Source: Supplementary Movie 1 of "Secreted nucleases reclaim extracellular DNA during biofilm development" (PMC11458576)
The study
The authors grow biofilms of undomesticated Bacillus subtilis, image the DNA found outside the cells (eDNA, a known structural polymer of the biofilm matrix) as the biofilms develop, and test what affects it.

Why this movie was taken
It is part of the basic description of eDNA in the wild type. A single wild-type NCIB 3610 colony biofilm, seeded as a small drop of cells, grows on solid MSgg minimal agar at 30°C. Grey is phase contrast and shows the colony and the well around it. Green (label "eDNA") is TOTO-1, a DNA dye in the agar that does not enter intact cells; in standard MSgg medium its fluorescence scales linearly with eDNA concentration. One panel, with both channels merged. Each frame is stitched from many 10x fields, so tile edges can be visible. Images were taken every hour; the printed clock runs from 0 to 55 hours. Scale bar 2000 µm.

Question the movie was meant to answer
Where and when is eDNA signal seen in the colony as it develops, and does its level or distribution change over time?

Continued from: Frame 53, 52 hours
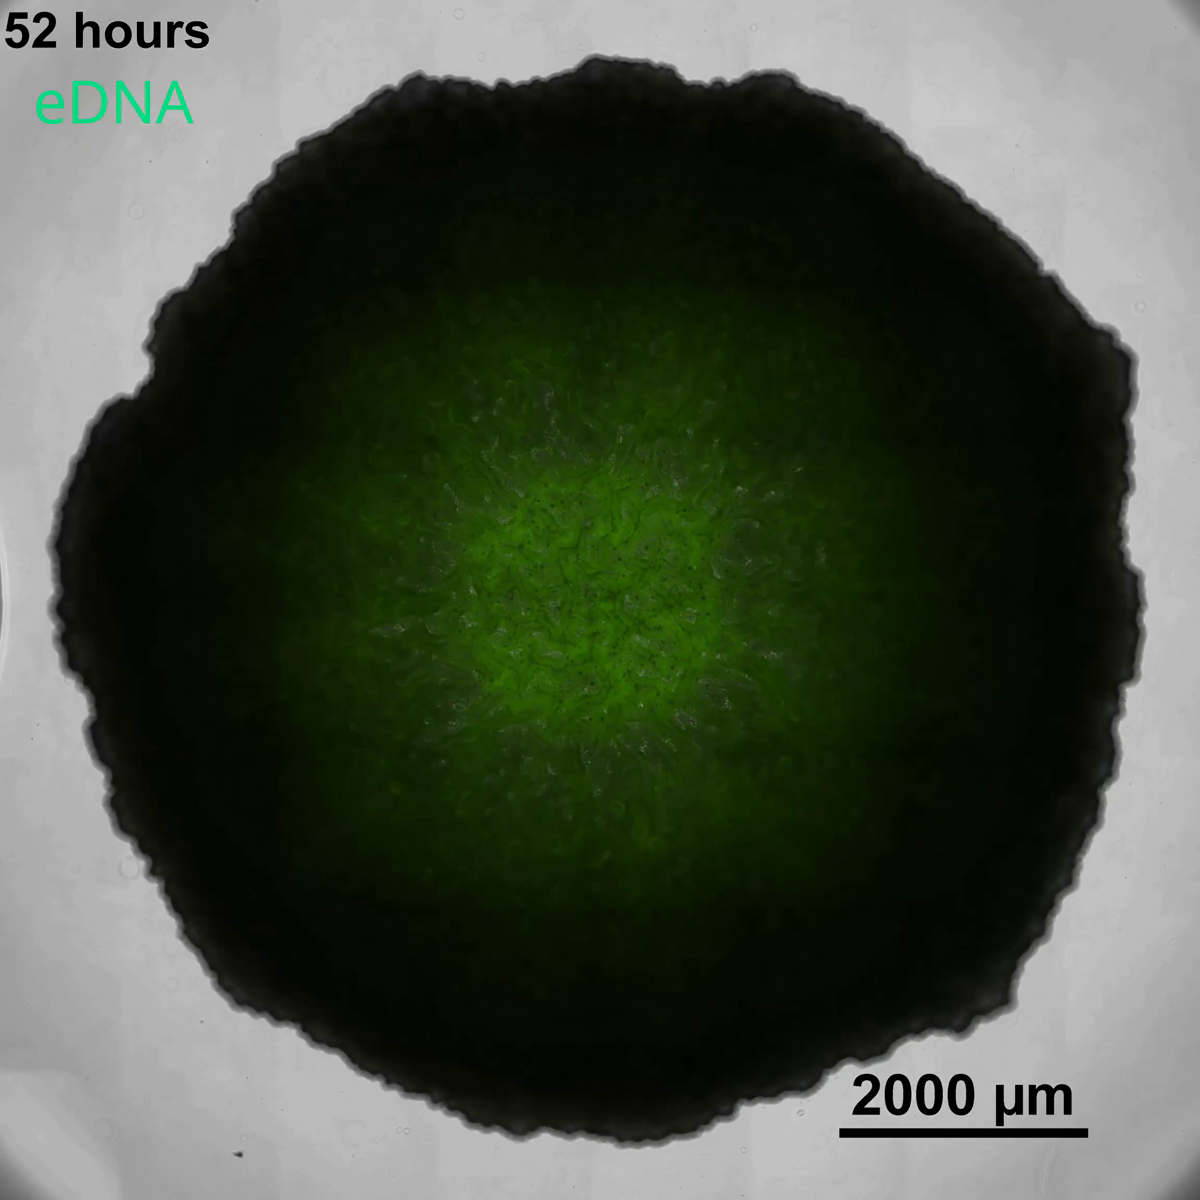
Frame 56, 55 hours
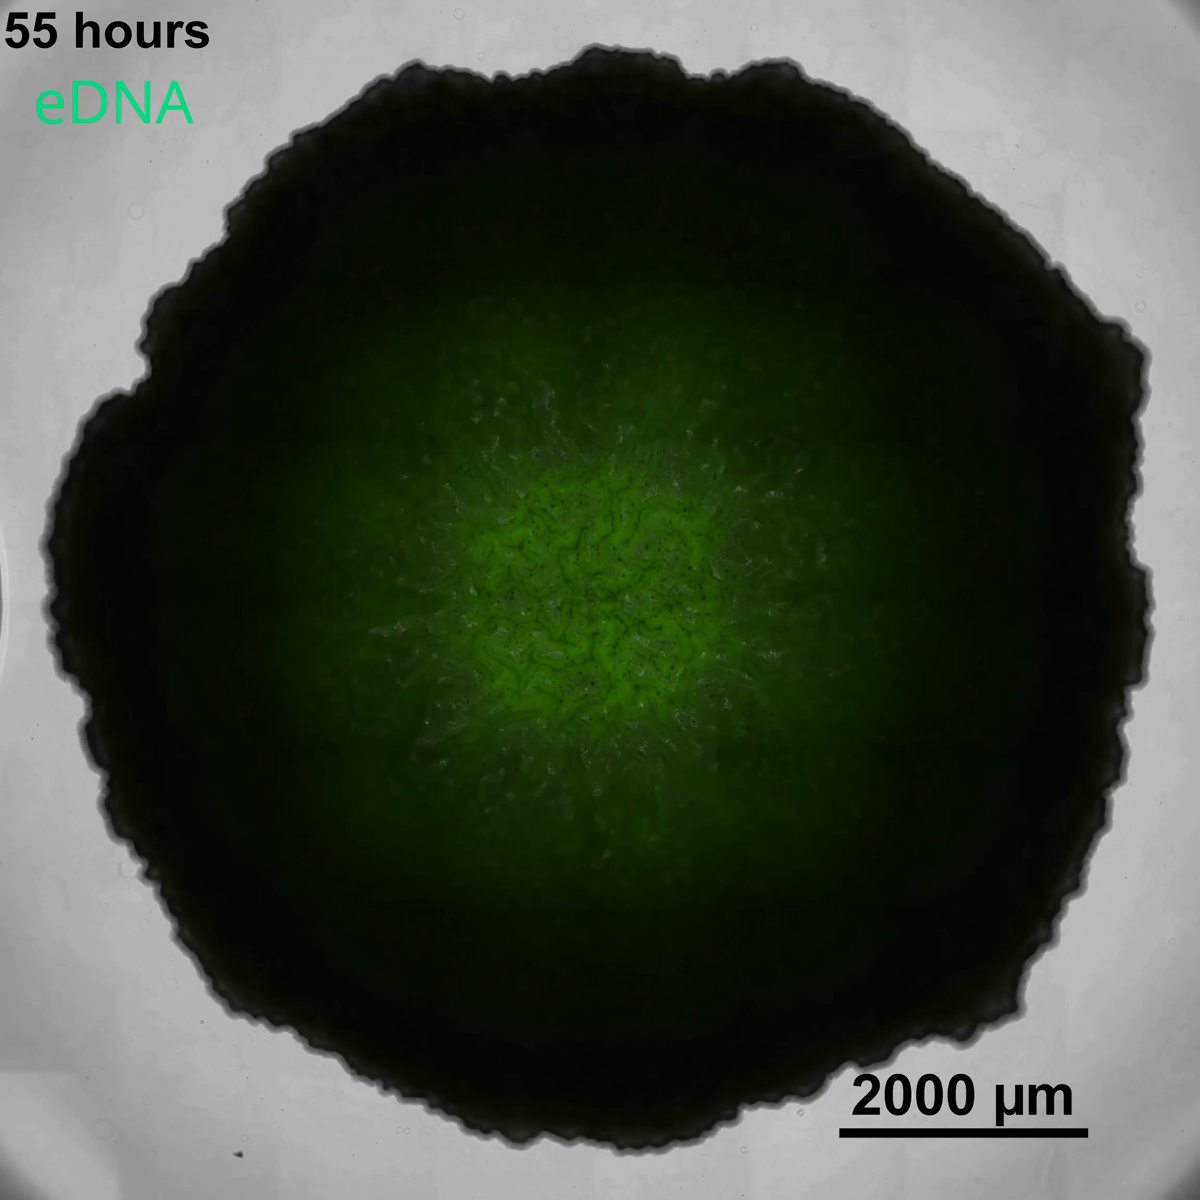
The biofilm has nearly stopped expanding, and its oldest region is still wrinkling while holding the strongest TOTO-1 signal. The colony widens only from about 8.8 to just under 9.0 mm in three hours, less than half its recent rate, probably because nutrients are running down or diffuse too slowly through the agar to feed so large a colony.

Within the same roughly 2.2 mm core, short dark creases join into longer, winding folds with brighter ridges between them, many running along the lines of the earlier eDNA strands. Compression of the matrix-bound film is the likely cause; the ridges may hold more eDNA or simply be less opaque than the creases. Around the core, the haze loses its remaining grain and dims only slightly, so whatever loss or masking lowers the signal is now slow.

Overall, signal rose as a single wave, from the drop edge at about 13-15 hours to a colony-wide peak near 26 hours, fell quickly to about 31, then reorganized and weakened slowly; the core now shows under half its peak. Strong signal trailed the growing margin by hours while it was rising and never reached it, although dense outer biomass could hide weak eDNA there.

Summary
A *B. subtilis* biofilm grows from founder cells into a matrix-bound film. Its eDNA level reflects release minus loss, read here by TOTO-1. Founders filled the 1.8 mm drop by about 8 hours without detectable eDNA. At 13-15 hours, eDNA appeared abruptly as a ring at the old drop edge, then broadened. The centre rose from 16 hours and nearly levelled by 20-21, and strong signal followed the margin outward, five to eight hours behind. The colony total peaked near 26 hours, then fell by about a quarter by 31 hours. Branching strands appeared at the core border from 27 hours and were carried outward. New strands arose inside the drop footprint at 31-33 hours and joined into a fixed network by 37-38. They faded at 40-48 hours, and dark, winding creases then marked their sites. The colony widened to about 9.0 mm, slowing after about 45 hours, probably from nutrient depletion. Lysis, active release and nuclease loss were not observed directly.

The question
The movie answers where and when clearly, and level partly. eDNA signal is absent at 0 hours, forms a ring at 15, fills the older interior by 22 and peaks at about 26. It is a branched mesh around a dimmer core at 33 hours, a central network at 38, and a weak, centre-weighted haze at 55, with the core under half its peak. It therefore changes as a pulse in level and also in distribution, and never becomes strong at the growing margin. Most of the fall comes at 26-31 hours. Darkening phase in the merge does not account for it, but thickening biomass and bleaching may contribute, and dead cells may add to the signal. This is one colony, read from a display rather than raw intensities.

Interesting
First, release started at the drop edge, not the centre. Founders concentrated there by drying may have crossed a density or nutrient threshold first. The pattern is clear; the cause is a guess. Vary inoculum density and drop size, with quorum-sensing, prophage and viability reporters.

Second, signal rose outward with a lag but peaked at 24-27 hours across the interior, out to about 4 mm across, and cells farther out never matched the core. Local age may start release while a colony-wide change ends it. In shaken MSgg culture the same strain also shows a brief eDNA peak as growth stops, without detected lysis (PMC3487849). I am moderately sure, because dense biomass could hide signal. Section colonies, measure DNA by depth, and move young margin cells onto fresh or spent agar.

Third, the 33-38 hour strands became the dark creases of 50-55 hours: the two patterns match in place, with brightness reversed. eDNA signal was therefore strongest along early folds. I am fairly sure of that identity, but not whether folds gather DNA, DNA helps set folds, or thickness first brightened and then hid the dye. Combine confocal height maps with DNase and matrix mutants.

